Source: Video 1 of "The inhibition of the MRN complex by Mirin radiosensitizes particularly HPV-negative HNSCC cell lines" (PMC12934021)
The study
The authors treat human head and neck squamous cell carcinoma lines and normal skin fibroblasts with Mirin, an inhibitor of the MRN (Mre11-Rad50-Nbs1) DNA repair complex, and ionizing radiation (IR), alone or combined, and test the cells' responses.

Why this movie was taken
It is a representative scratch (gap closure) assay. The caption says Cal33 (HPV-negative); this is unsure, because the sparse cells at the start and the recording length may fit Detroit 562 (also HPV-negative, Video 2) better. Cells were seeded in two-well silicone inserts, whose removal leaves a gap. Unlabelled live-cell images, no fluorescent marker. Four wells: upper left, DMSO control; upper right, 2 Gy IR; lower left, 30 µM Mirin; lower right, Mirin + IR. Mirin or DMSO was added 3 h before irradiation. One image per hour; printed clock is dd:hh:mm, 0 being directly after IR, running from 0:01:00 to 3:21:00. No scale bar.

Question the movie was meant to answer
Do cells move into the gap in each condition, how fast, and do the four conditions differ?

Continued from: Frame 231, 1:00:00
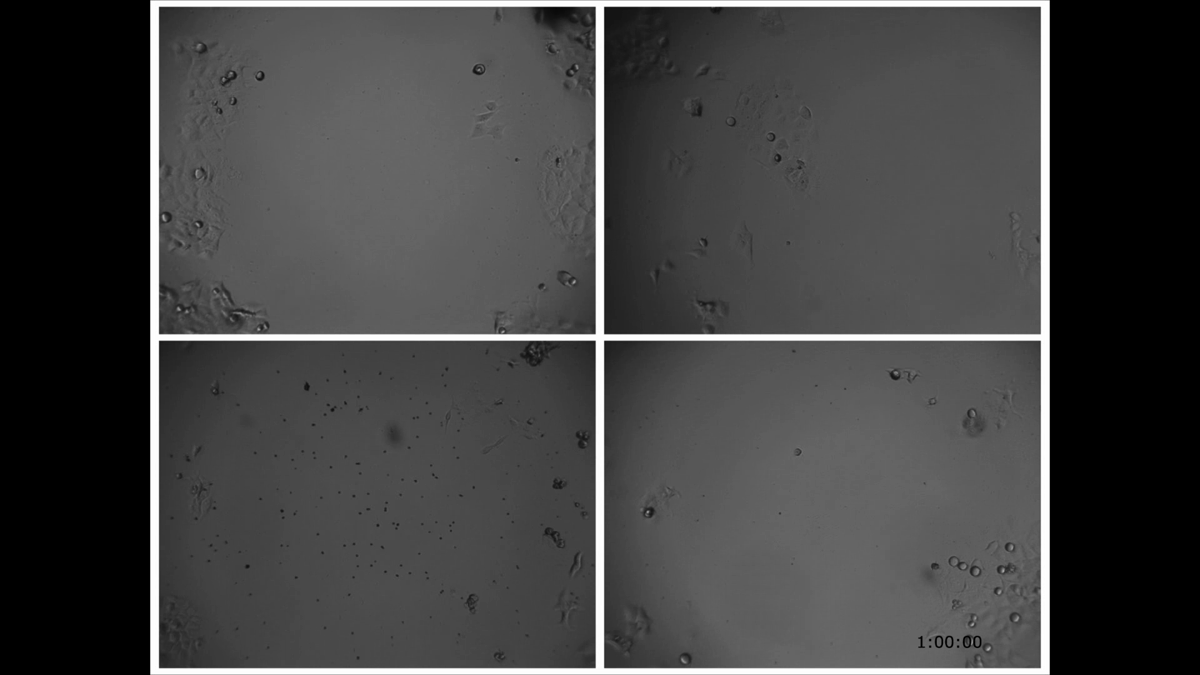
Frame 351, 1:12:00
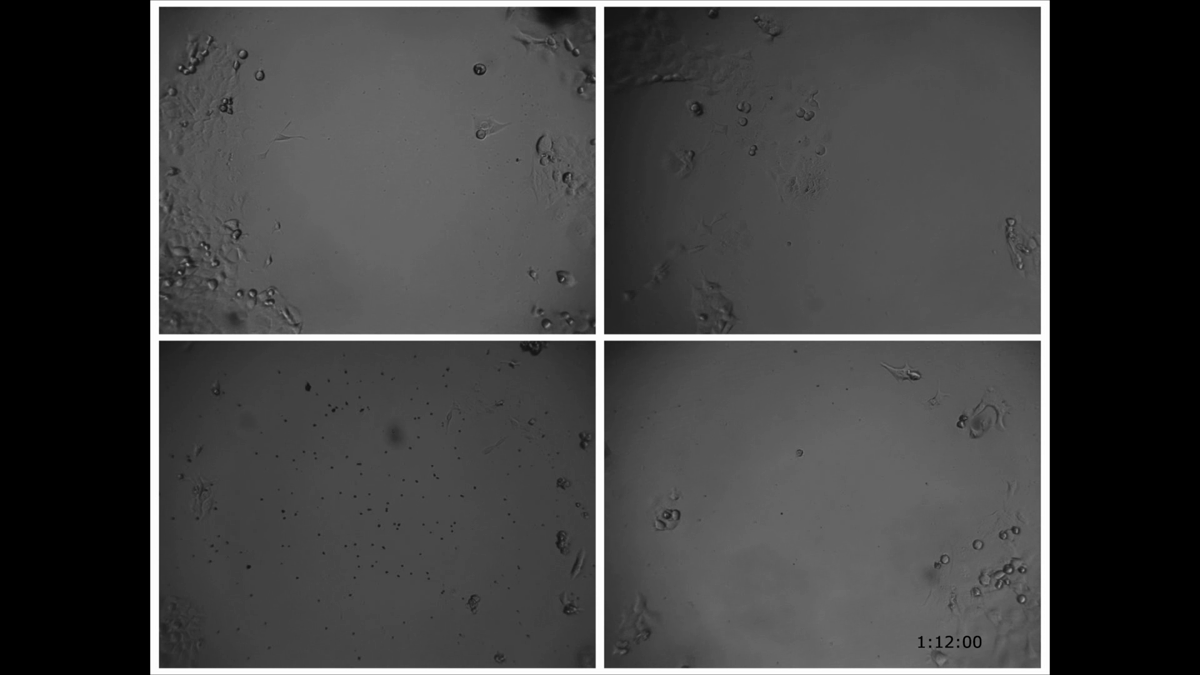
The control cells have begun to fill the gap through sheet spreading, escape of single cells and division. Along one margin, separate islands merge by about 28 h into a continuous, cobbled sheet whose lower edge bulges into the gap; the opposite margin does not advance and rounds up. A spindle cell appears ahead of the sheet by 30 h, probably a migrant from it. By 32 h it is a doublet of equal round bodies, and by 34 h two separate spindles. This is the clearest division so far, and it shows daughters regaining polarity within hours.

In the 2 Gy well, the upper marginal island spreads a flat sheet that reaches the rear of the gap-facing patch by 32 to 34 h and is continuous with it by 36 h. Irradiated cells can therefore still spread and join as a sheet, but they fill space behind the front: the patch rounds again, with several doublets that fit continued mitotic entry, and hardly advances.

In Mirin + IR, a long-rounded pair gives way to a spread, elongated group, so some rounding is reversible. One very large, flat cell may be polyploid after failed division. Many others stay round. Mirin-only cells hardly change.

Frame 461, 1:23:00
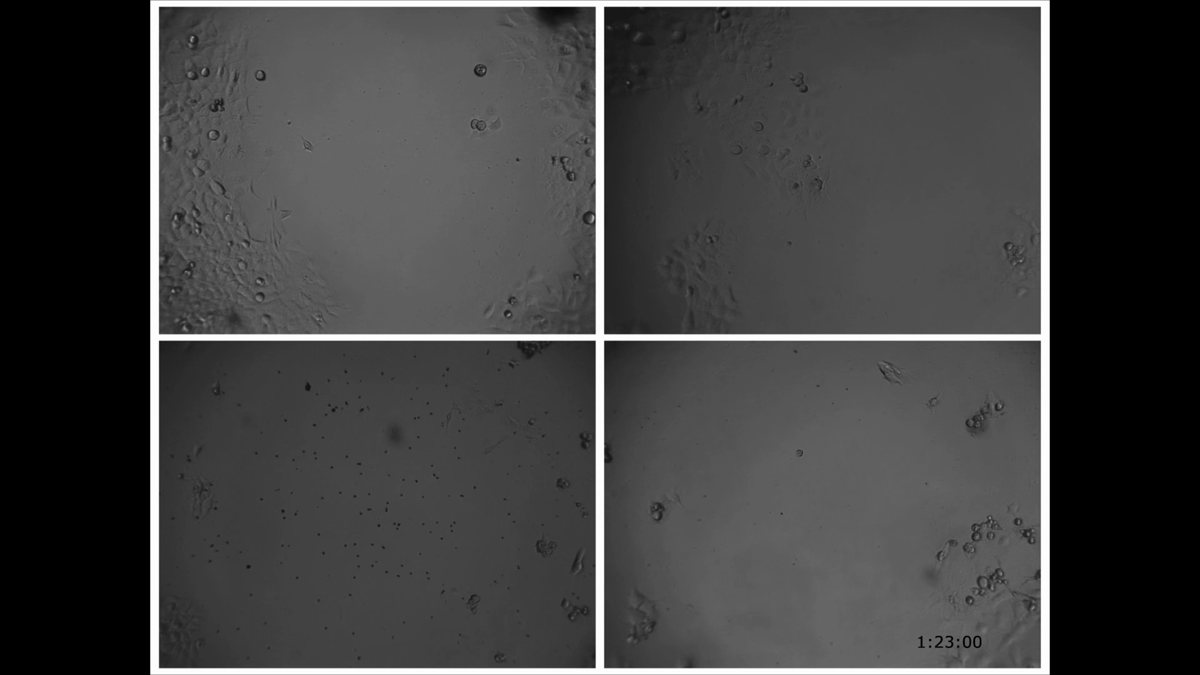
The control sheet is now advancing as a cohesive front. Round cells crowded its bulging lower edge until about 39 h, then flattened into elongated, closely packed cells by 43 to 45 h as the edge moved outward. Divided cells re-spreading, together with lamellar crawling, probably drive this. Single cells travel ahead of the sheet and keep changing shape. The opposite margin, which had not advanced, now spreads a flat sheet too.

In the 2 Gy well, cells behind the patch form a broader, flatter sheet, so growth and spreading persist, but the patch's leading edge gains little ground.

In Mirin + IR, the upper spindle cell rounds into several bodies by 39 h, then re-spreads as a small flat group, which suggests division. The very large flat cell gives way to a clump of round bodies: fragmentation, abnormal division or neighbours piling up could explain this, so polyploidy remains unproven. Many marginal cells stay round, some now bearing thin processes.

Mirin-only cells remain nearly static, although one marginal clump shifts slightly into the gap and compacts.

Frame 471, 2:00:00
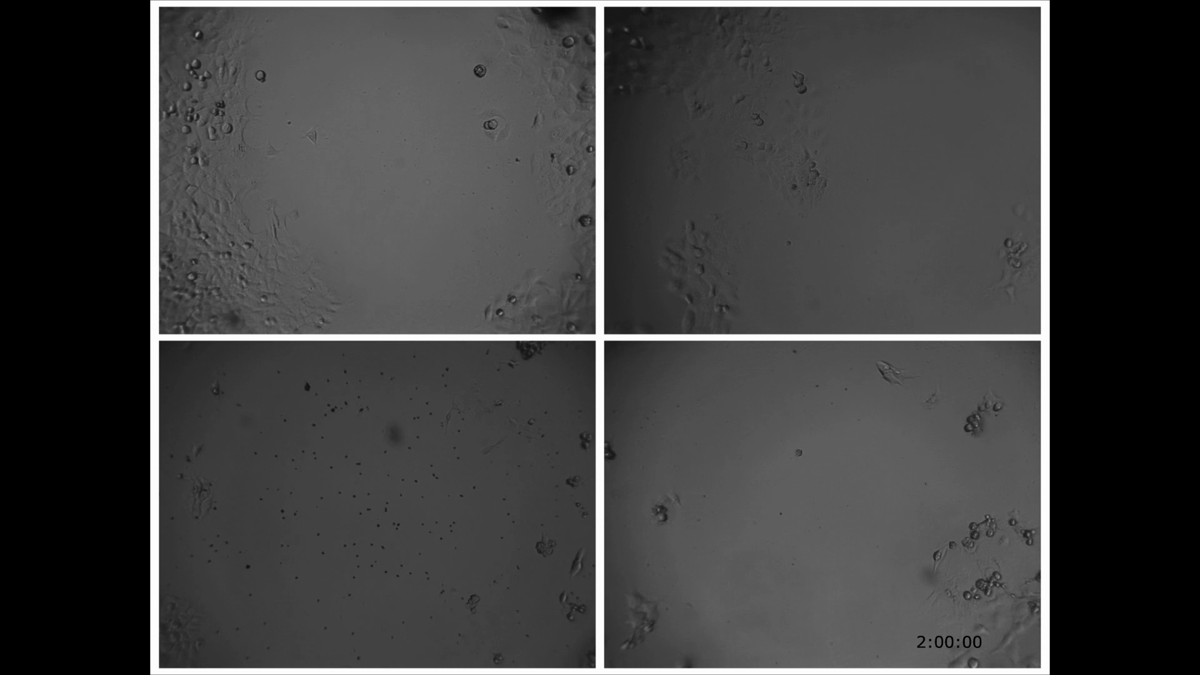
Control cells are still dividing and crawling at their front, though one hour brings little new ground. Several round cells in the bulging sheet have flattened while others have rounded up along the upper part of the same margin, fitting cells leaving and entering mitosis at different times. The single cell farthest ahead has broadened from a spindle to a triangle with little displacement, and another fan-shaped cell now stands out between it and the sheet; both probably have lamellipodia. Among the isolated cells in the gap, the round doublet now lies over its flat neighbour and has not re-spread.

In the 2 Gy patch, a single round cell has become two bodies pressed together, probably dividing, and another nearby has flattened, yet the leading edge does not advance. Damage at this dose therefore has not abolished the cycle of rounding and re-spreading.

Mirin + IR cells mostly stay rounded and only rearrange within their clumps, though one small isolated cell has flattened. Mirin-only cells barely change.

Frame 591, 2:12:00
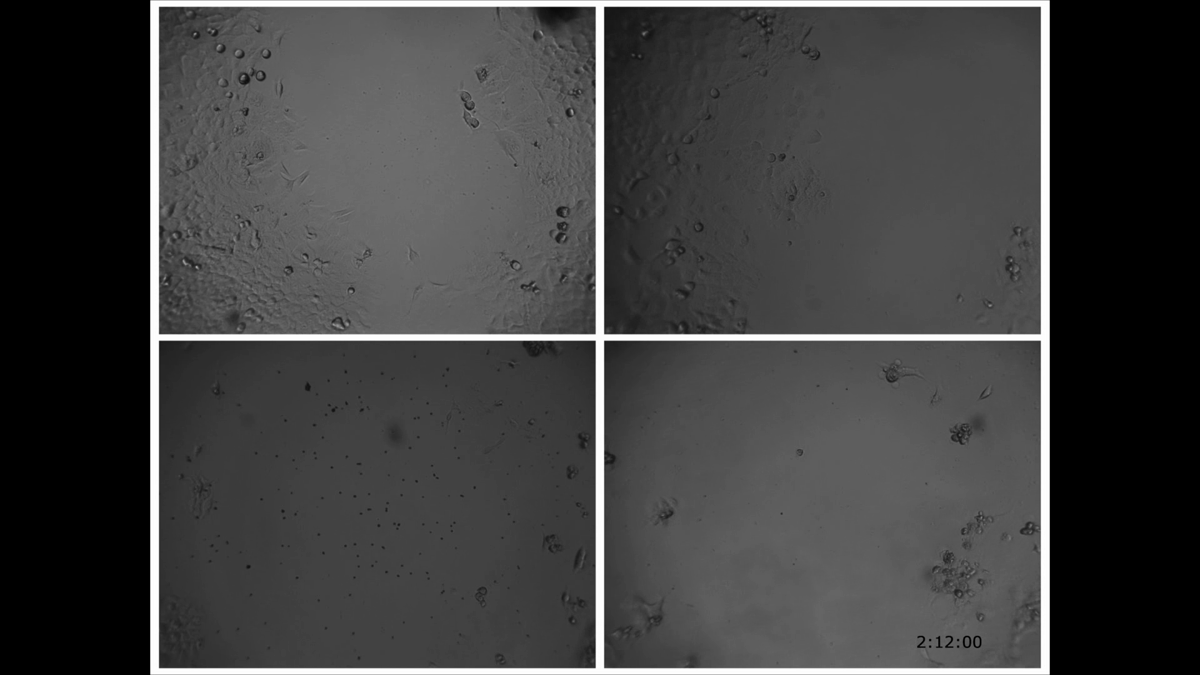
Control cells are now narrowing the gap from both sides by dividing, re-spreading and crawling, and the open area falls from about 70% to 45% of its starting size. At one corner, an island's round cells become more numerous by 52 h, then give way to a flat sheet reaching into the gap by 54 h, as expected if many divided close together. Both margins become more densely cobbled, and a few thin or triangular cells lead into the remaining space. The opposite sheet reaches the isolated gap group, itself still rounding and rearranging, by 59 to 60 h. An unusually large, flat, granular cell sits at that sheet's edge and could be polyploid.

In the 2 Gy well, the lower marginal island, still separate at 56 h, joins the sheet behind the patch by about 59 h. Growth and spreading mainly fill space behind the front, so the open area falls only from about 76% to 63% and the foremost tip gains little.

In Mirin + IR, the ring of round cells draws together into a compact clump, probably through cell-cell adhesion and actomyosin pulling while substrate grip weakens; some loss of cells is possible. A few slender cells nearby remain spread, so motility is not abolished. Mirin-only clumps change shape, but the gap stays wide open.

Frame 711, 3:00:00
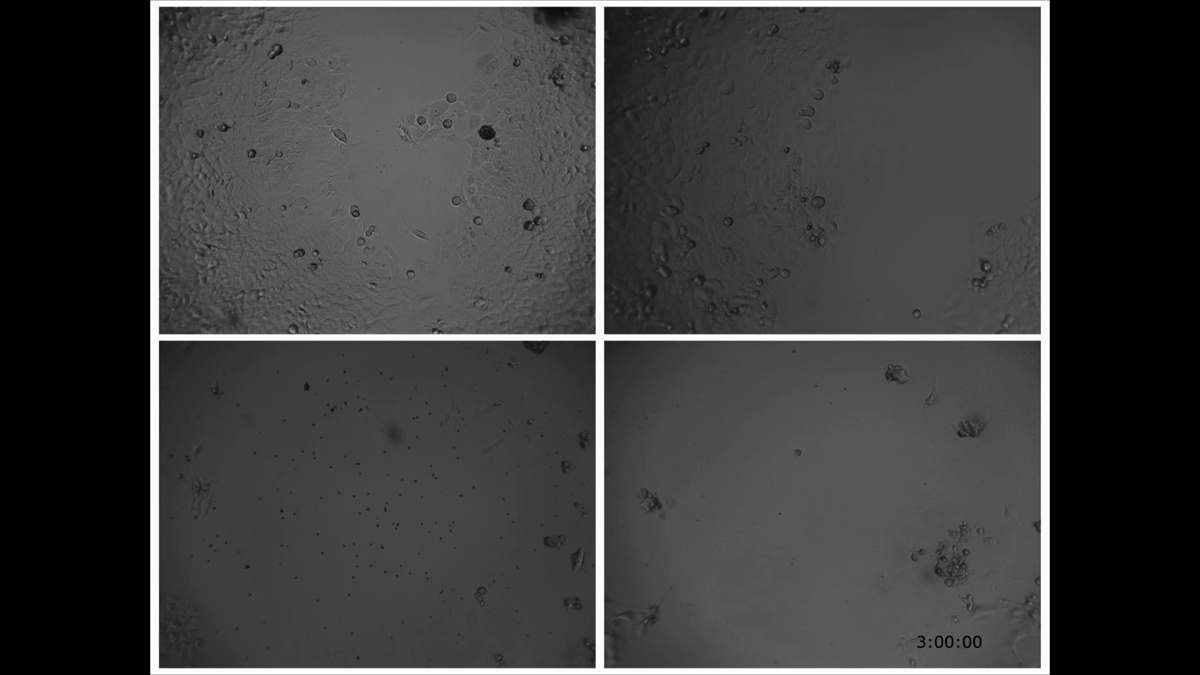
Control cells are now closing the gap, and the open area falls from about 45% to 18% of its starting size. At one end the opposing sheets appear to meet by about 71 to 72 h, as stretched cells bridge the remaining space. Division at the front contributes: leading cells become doublets by 68 h and small clusters of round bodies by 70 h. The isolated gap group is already part of the opposite sheet by about 62 h and now forms its projecting tip, edged by taut, elongated cells. The very large, granular cell at that edge pulls up into a giant sphere at 65 h and condenses to a dense, dark body by 66 h, which fits death or detachment of a probably polyploid cell. No division follows.

The 2 Gy sheet fills in beside its old tip, giving a longer, straighter front with many round cells and some pairs, and its opposite margin grows into a sheet too. Proliferation and spreading therefore continue, but the tip itself still gains little.

In Mirin + IR, the cell group with a long process retracts into a compact clump by 68 h and others tighten too, suggesting contraction and weakening adhesion. Yet a lone cell comes into view at the lower edge by 68 h, puts out long, fine processes and crawls several cell widths into the gap by 72 h, so motility survives. Mirin-only cells mainly compact, and their gap stays open.

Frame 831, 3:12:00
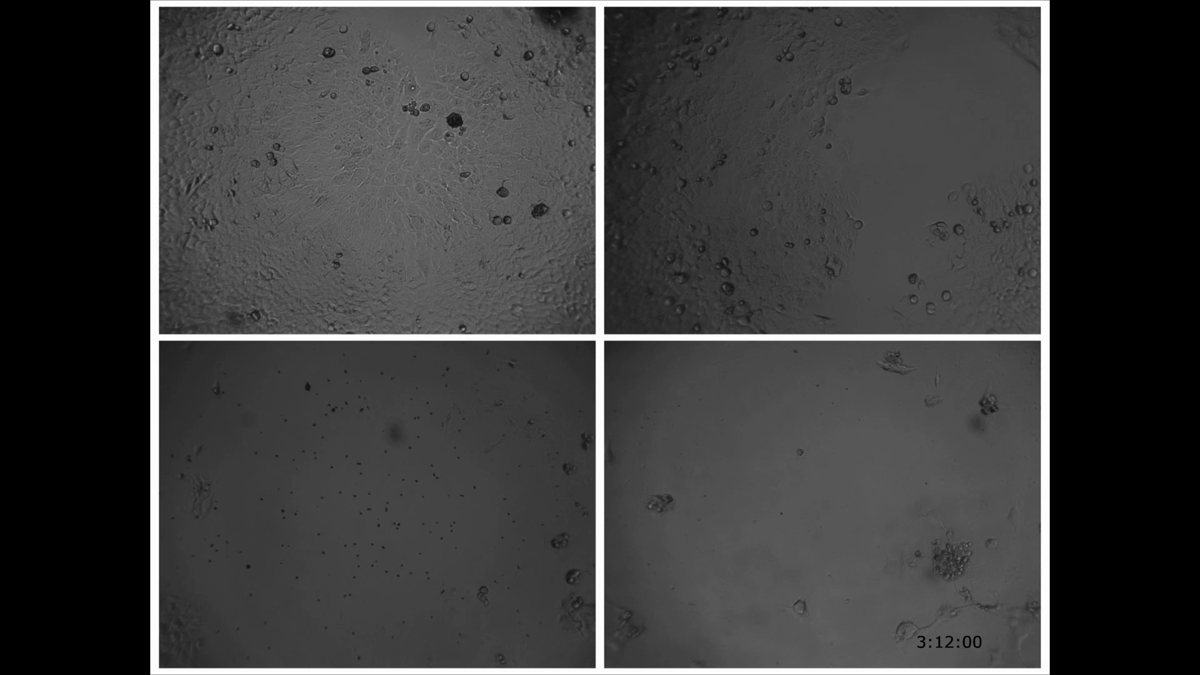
Control cells have completed closure: the opposing sheets join along the lower gap by about 78 to 80 h, and the last opening beside the former gap group is essentially filled by 84 h. Long, flat cells meet across the former gap, as expected when lamellipodia make contact and cadherin junctions form. The dense body moves with the advancing sheet, then slows as the fronts meet, so it is probably attached to cells and reports their collective motion. Some round cells persist, but the monolayer is continuous beneath or around them.

The 2 Gy cells keep narrowing their gap, from about half to a third of its starting area. Both fronts gain ground, and the opposite margin expands with many round cells and pairs, so proliferation and spreading continue, only delayed relative to the control.

In Mirin + IR, the lone gap cell crawls farther from its neighbours until about 76 h, then mostly changes shape with little net travel. Another cell has a long, thin process, while the large clump compacts further. Motility therefore survives without a cohesive front. Mirin-only clumps mostly round or reshape; a ragged, spread cell mass enters from the lower corner at 82 to 83 h and reaches a marginal clump by 84 h, the first sign of active movement from outside the view. Their gap stays open.

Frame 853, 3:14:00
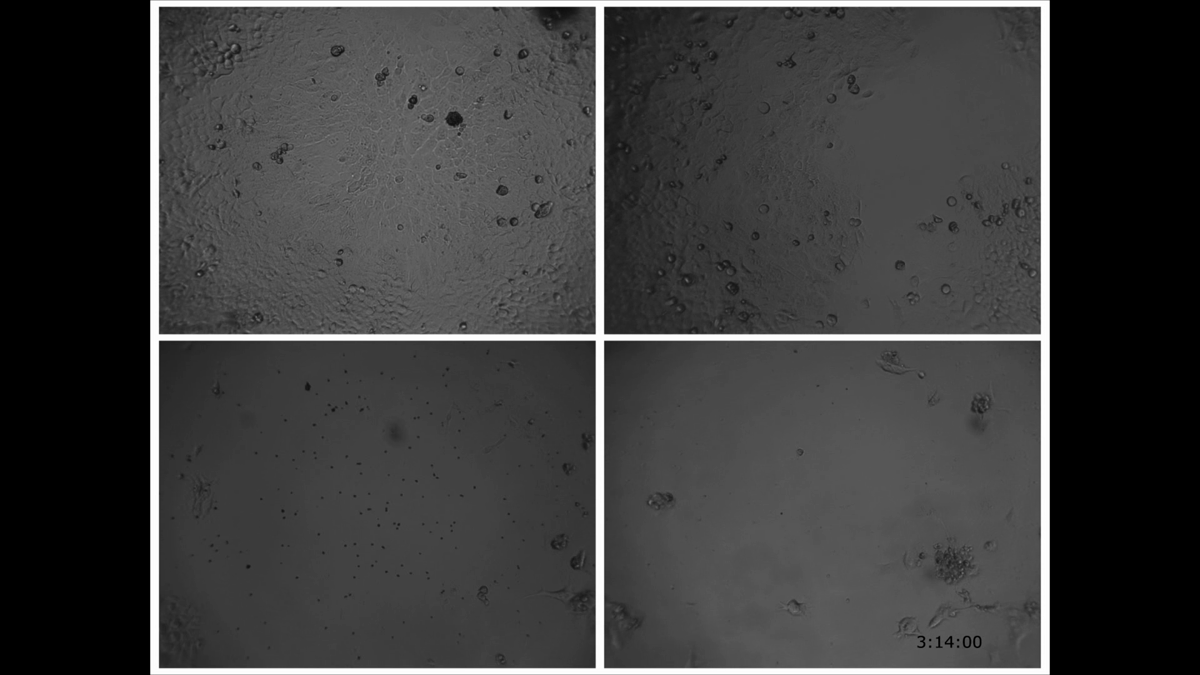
The control cells have shifted from closing the gap to remodelling the joined sheet. The dense body, which earlier moved with the sheet, now barely shifts, suggesting that collective movement has slowed, probably through contact inhibition and crowding. Cells beside it show clearer cobbled outlines, which fits maturing cadherin junctions. A nearby cluster of round bodies lengthens into a chain at 85 h and is reduced to a dark pair by 86 h; re-spreading, detachment or death could explain this.

The 2 Gy fronts keep converging: the open strip along the lower gap narrows by about a third in these two hours, as flat cells with ruffled edges lead from the opposite margin. Round cells in the gap change position, so they are probably loosely attached.

Mirin-only cells now make their clearest protrusions: the clump joined by the incoming cell mass sends out two processes at 85 h and one long, tapered process into the gap by 86 h. At least these cells can polarize and spread, unlike the unchanging groups on the opposite side, although no front advances. In Mirin + IR, the lone gap cell spreads fine processes and another group extends a process ending in a small round body, so adhesion and protrusion persist.

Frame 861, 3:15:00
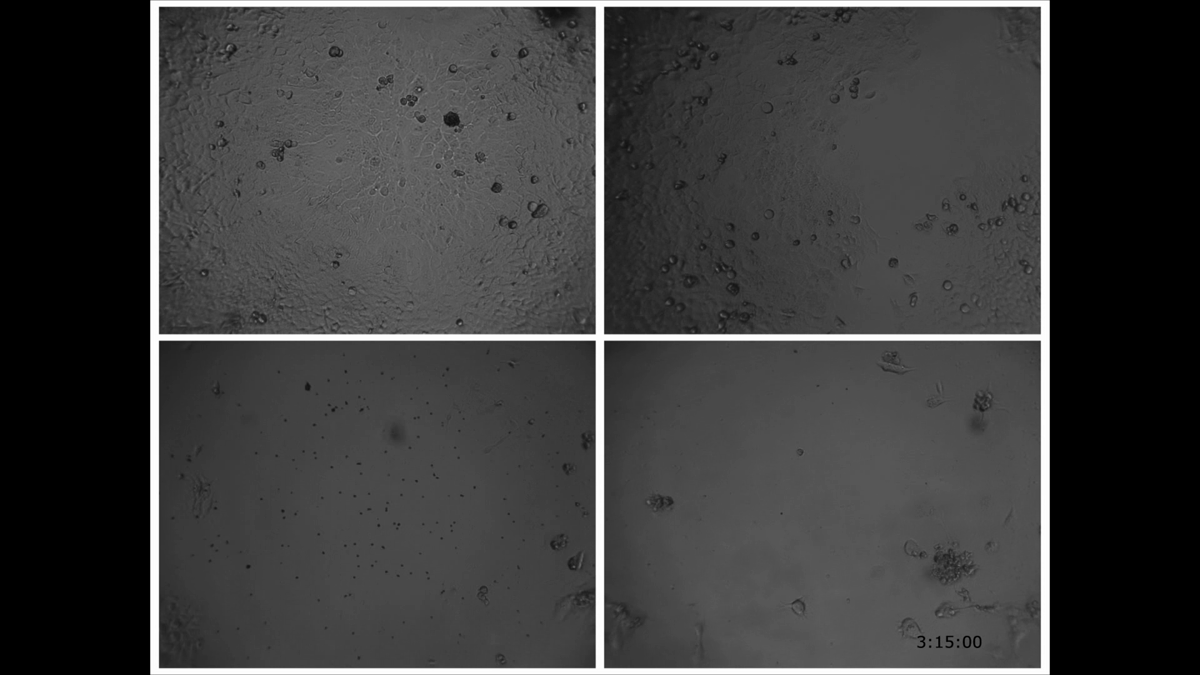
Mirin-treated cells are making and withdrawing protrusions within an hour, so their adhesion machinery works but produces no lasting advance. In Mirin-only, the marginal clump has drawn in its long process and now shows a short, broad flat edge, probably because actomyosin retraction overcame weak adhesions at the tip. That makes the protrusion I called their clearest a transient one.

In Mirin + IR, the process ending in a small round body has lost that body and shortened, and the lone gap cell has gathered into a teardrop that keeps fine processes. A small cell beside the large clump now looks broader and flatter, and a slender cell appears at the lower edge, perhaps having crawled into view. These cells keep changing shape individually without building a front.

In the control, the dark pair is again a cluster of several round bodies, so the chain was not simply lost; division, regrouping or blebbing are possible. The sheet stays closed. In the 2 Gy well, thin cells fan out from the front and others elongate at the opposite margin, and the lower gap narrows a little further, so spreading continues on both sides.

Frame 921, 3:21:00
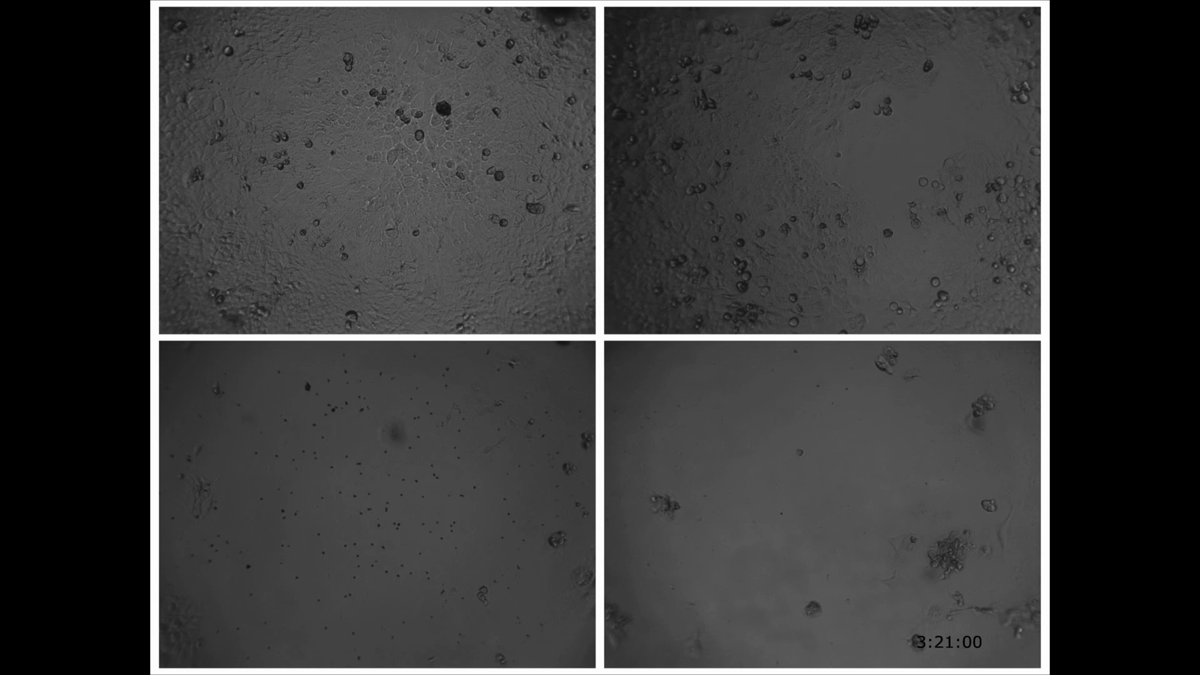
The 2 Gy sheets now meet: cells from the two fronts touch across the lower gap by about 88 h and form a continuous layer there by 91 h. The upper gap stays open, at about 13% of the starting open area, and round cells become more numerous.

The lone Mirin + IR gap cell has lost its grip. It still holds fine processes at 89 h, rounds by 90 h and ends as a dark, lobed body. Three hours without re-spreading outlasts divisions seen in the control, so arrested mitosis or death is likelier than normal division. A flat cell at the lower edge also gathers into a dense clump at 90 h, and the group at the upper edge compacts. Beside the large clump, though, thin branched cells still spread by 93 h, so adhesion is weakened, not absent. In Mirin-only, a clump sends out another long process at 88 h and a tapered cell stands alone at 89 h, but neither lasts, and the gap stays open.

Control cells keep the sheet sealed, with clearer cobbled outlines near the dense body, which drifts only slightly as junctions mature and crowding limits movement.

Overall, 2 Gy cells close later, whereas neither Mirin well closes. Lost proliferation, survival and adhesion probably contribute alongside migration. Sparse starting margins and single wells prevent separating these or judging whether IR adds to Mirin.

